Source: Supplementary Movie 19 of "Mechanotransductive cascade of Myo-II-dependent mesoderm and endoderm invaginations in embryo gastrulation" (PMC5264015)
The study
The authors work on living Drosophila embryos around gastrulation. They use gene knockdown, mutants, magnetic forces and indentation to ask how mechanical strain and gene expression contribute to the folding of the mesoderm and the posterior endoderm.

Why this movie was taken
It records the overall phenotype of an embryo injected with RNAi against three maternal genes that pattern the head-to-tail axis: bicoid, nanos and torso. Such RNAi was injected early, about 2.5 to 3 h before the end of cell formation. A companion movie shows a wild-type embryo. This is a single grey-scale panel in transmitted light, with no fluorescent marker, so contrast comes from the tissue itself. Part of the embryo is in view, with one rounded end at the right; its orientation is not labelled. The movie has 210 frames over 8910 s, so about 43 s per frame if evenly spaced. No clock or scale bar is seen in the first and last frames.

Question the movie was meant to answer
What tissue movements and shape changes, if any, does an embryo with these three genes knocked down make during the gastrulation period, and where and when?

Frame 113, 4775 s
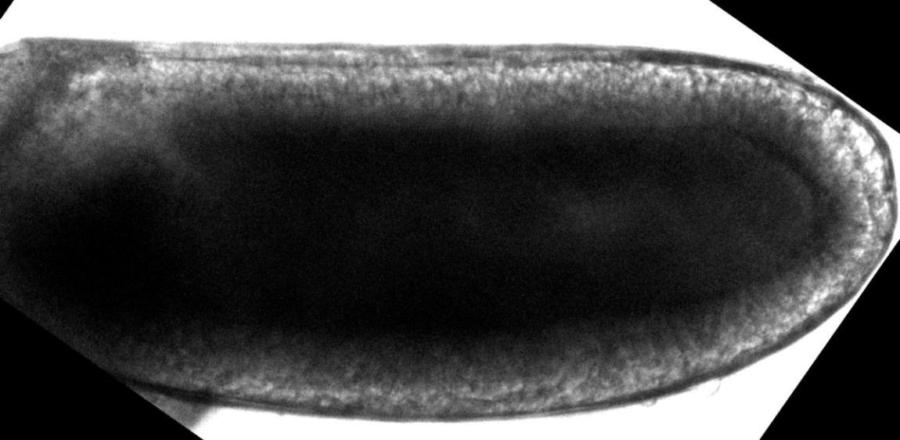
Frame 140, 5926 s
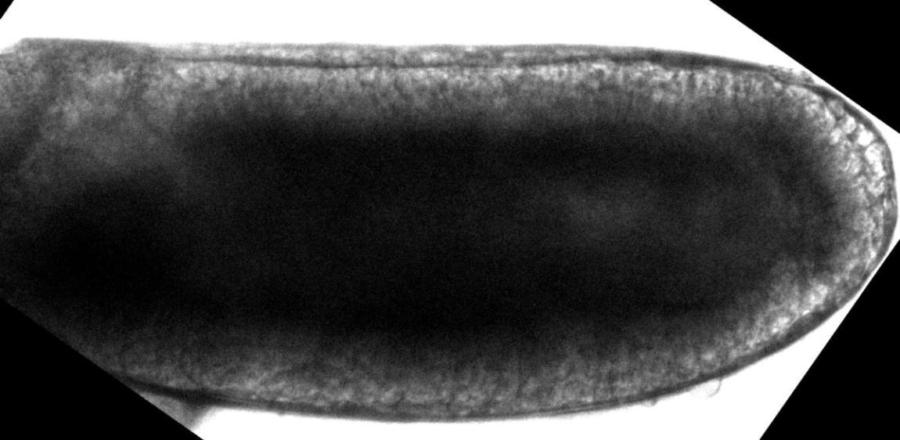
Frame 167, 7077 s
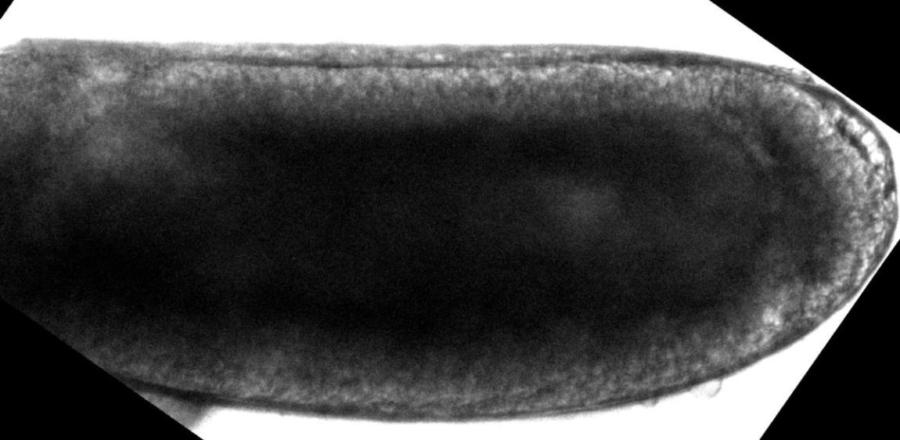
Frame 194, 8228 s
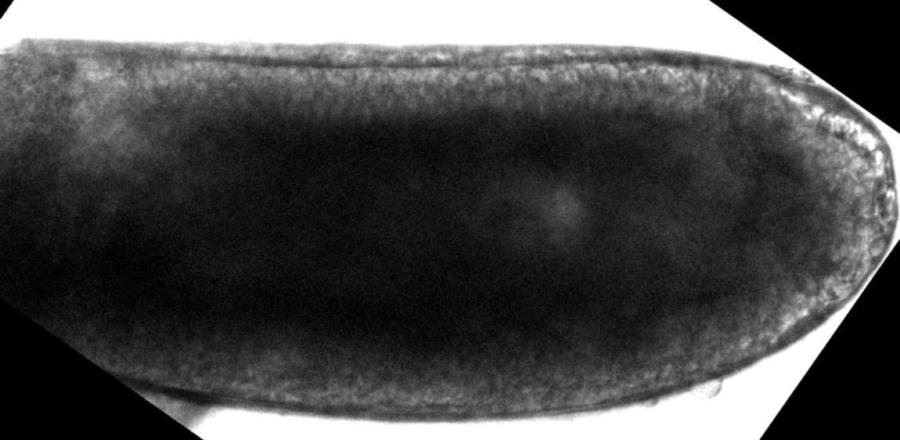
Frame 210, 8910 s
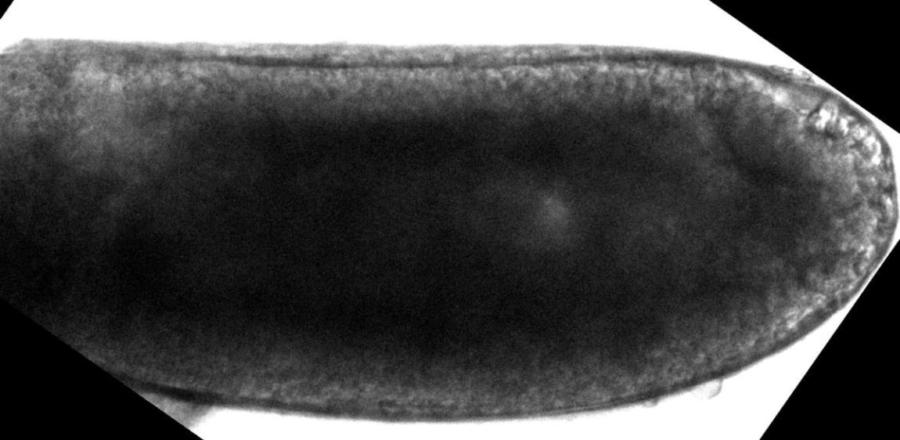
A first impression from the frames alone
A diffuse pale patch condenses into a compact spot and moves away from the pole. Seen: a faint haze in the central yolk becomes a small bright spot by about 7375 s and is most compact by 8143-8910 s, drifting away from the pole by roughly a tenth of the embryo's width after about 6350 s. Its drift argues against a fixed illumination flaw. Inference: it may be a yolk-poor cytoplasmic island, an aggregate of yolk nuclei, internal tissue such as mesoderm, or a locally thin light path where tissue facing the viewer or objective opens or folds. The last option would make it an indirect sign of an out-of-profile furrow. Condensation as well as transport is not explained by simple flow.

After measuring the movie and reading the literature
A pale yolk patch shrinks to a spot
In one fly embryo with head-to-tail patterning genes knocked down, a faint pale streak in the central yolk shortens into a compact bright spot and shifts slightly away from the rear end, but the one normal embryo filmed also forms a moving pale spot, elsewhere in its yolk.

What this cannot show comes first. One focal plane, no nuclear or tissue label and one embryo per condition mean that the spot's depth, content and cause are untested.

During gastrulation the Drosophila yolk is a dark mass surrounded by paler cells. In this one knockdown embryo a pale spot forms in the posterior half of the yolk, and it is real. Its excess brightness rises from 16.5 grey levels at frame 97 to 48.8 at frame 209, while its length along the embryo (sigma) falls from 58 px at frame 129 to 21 px; its width stays near 20-25 px, and half-widths agree.

Closer tracking changes how it forms. Patchy haze already lies on the axis in the first frame, dims around frames 45-65 and returns as about three patches. The one that survives sits still until about frame 152, then moves 29 px away from the pole, 8% of the embryo height. The fitted centre moves 60 px, but much of that is one-sided shrinkage: the poleward edge retreats 103 px and the other edge 24 px. The lower embryo outline stays within 2 px, so a fixed lamp flaw is excluded. Neighbouring yolk drifts the same way by 5-12 px, so simple yolk movement accounts for part of it.

Other measurements also count against active condensation. All the yolk brightens, and the spot-to-yolk ratio is 3.6 at frame 115, 4.7 at 155 and 4.0 at 209. Total excess light falls late (computed). The final roundness may be only the blur limit of a scattering embryo (inference).

The single wild-type embryo also forms a pale moving spot. It emerges around frames 152-160, reaches a log contrast of 0.63 against 0.54 in the knockdown, and moves about 40 px. It lies elsewhere, in the anterior ventral yolk, and arises without the earlier haze, so it is a partial control. Still, knockdown specificity is not supported.

The best explanation is a yolk-thin pocket of unknown content. Internal tissue pressing into the yolk is a live rival, because the nearby posterior epithelium folds at about this time. A ventral furrow facing the viewer is disfavoured, since the authors label the view as lateral with ventral down.

The paper describes folding, absent germ-band extension and a posterior cup, not the spot. Fig. 6f does not mark it; Supplementary Fig. 10e has a faint unmarked haze at 6000 s. Ten searches found no description; the nearest paper opened, PMC10449164, concerns earlier sorting of lipid and yolk. The sighting is reliable, the cause unresolved, the interest low.

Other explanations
1. Internal tissue (mesoderm or endoderm) displacing yolk. About 18%. For: a cleft-like shape near the pole on the ventral side from about frame 135-155 and nearby bands that shift away from the pole (tracking noisy, with a jump). Against: no connection from spot to epithelium is seen, and haze is present at frame 1. Needs: tissue label; not available.
2. Light path through a furrow facing the viewer. About 7%. Against: the paper labels the view lateral, dorsal up, ventral down, so the ventral furrow lies at the lower edge. A local thinning of the lateral wall is not excluded.
3. Cluster of yolk nuclei with cytoplasm: a special form of the best explanation. Needs a nuclear label; not available.
4. Injection residue or clear zone. About 8%. For: injected from the anterior, pale area at the left end. Against: the left patch (x about 355) stays within 353-390 px over frames 34-122 and fades; a wild-type spot exists (whether that embryo was injected is not stated in what I read).
5. Optical artefact (lamp hot spot, lens-like embryo, focus, display scaling). About 7%. Against: motion within a still outline and different neighbour displacements. For: the early haze lies on the axis, where a cylinder would focus light; the saturated background (255) means lamp level cannot be checked.

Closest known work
Nearest opened: PMC10449164 (passages): lipid droplets go to the peripheral cells, leaving glycogen and yolk vesicles in the central yolk cell. Same: yolk contents sort in space. Differs: cellularization stage, no late pale spot. What is left as new is only the sighting of a late, compact, moving pale spot in transmitted light.
PMC5264015 (source, opened): same movie; describes folding only.
PMC3616919 (opened): about 100 yolk nuclei stay inside the embryo; candidate content, but earlier stages and no clustering into a spot.
PMC4636290 (opened): tsl and fog mutants lack endoderm invagination; about epithelium.
PMC6828711 (opened): gene expression in yolk only.
PMC10645513 (not opened, abstract): cortex-driven flow models in the early embryo; possible mechanism, earlier stage.
PMC10089979 was opened by a mistaken id and is irrelevant.
Ten title/abstract searches found no description, a weak test for a detail of this kind.

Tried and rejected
Fixed illumination flaw (moves within a still outline). Repeated frames (none). Focus or lamp step causing the shortening (steps at frames 31 and 118 only). My own first reading of a poleward movement followed by a reversal, and of a 60 px drift: both came from the Gaussian centre being pulled by a fading second patch; backward peak tracking gives no poleward movement and a 29 px drift. Anterior pale patch travelling into the spot, suggested by slanting lines in a check: not supported. Co-movement with posterior tissue: inconsistent patch matches, not claimed. Gathering of constant pale material: integrated excess falls. Knockdown specificity: not supported, 1 of 1 wild type also has a spot. The same contrast measure gives -0.03 in wild-type yolk at frame 144 and 0.63 at 208, so it can report absence as well as presence.

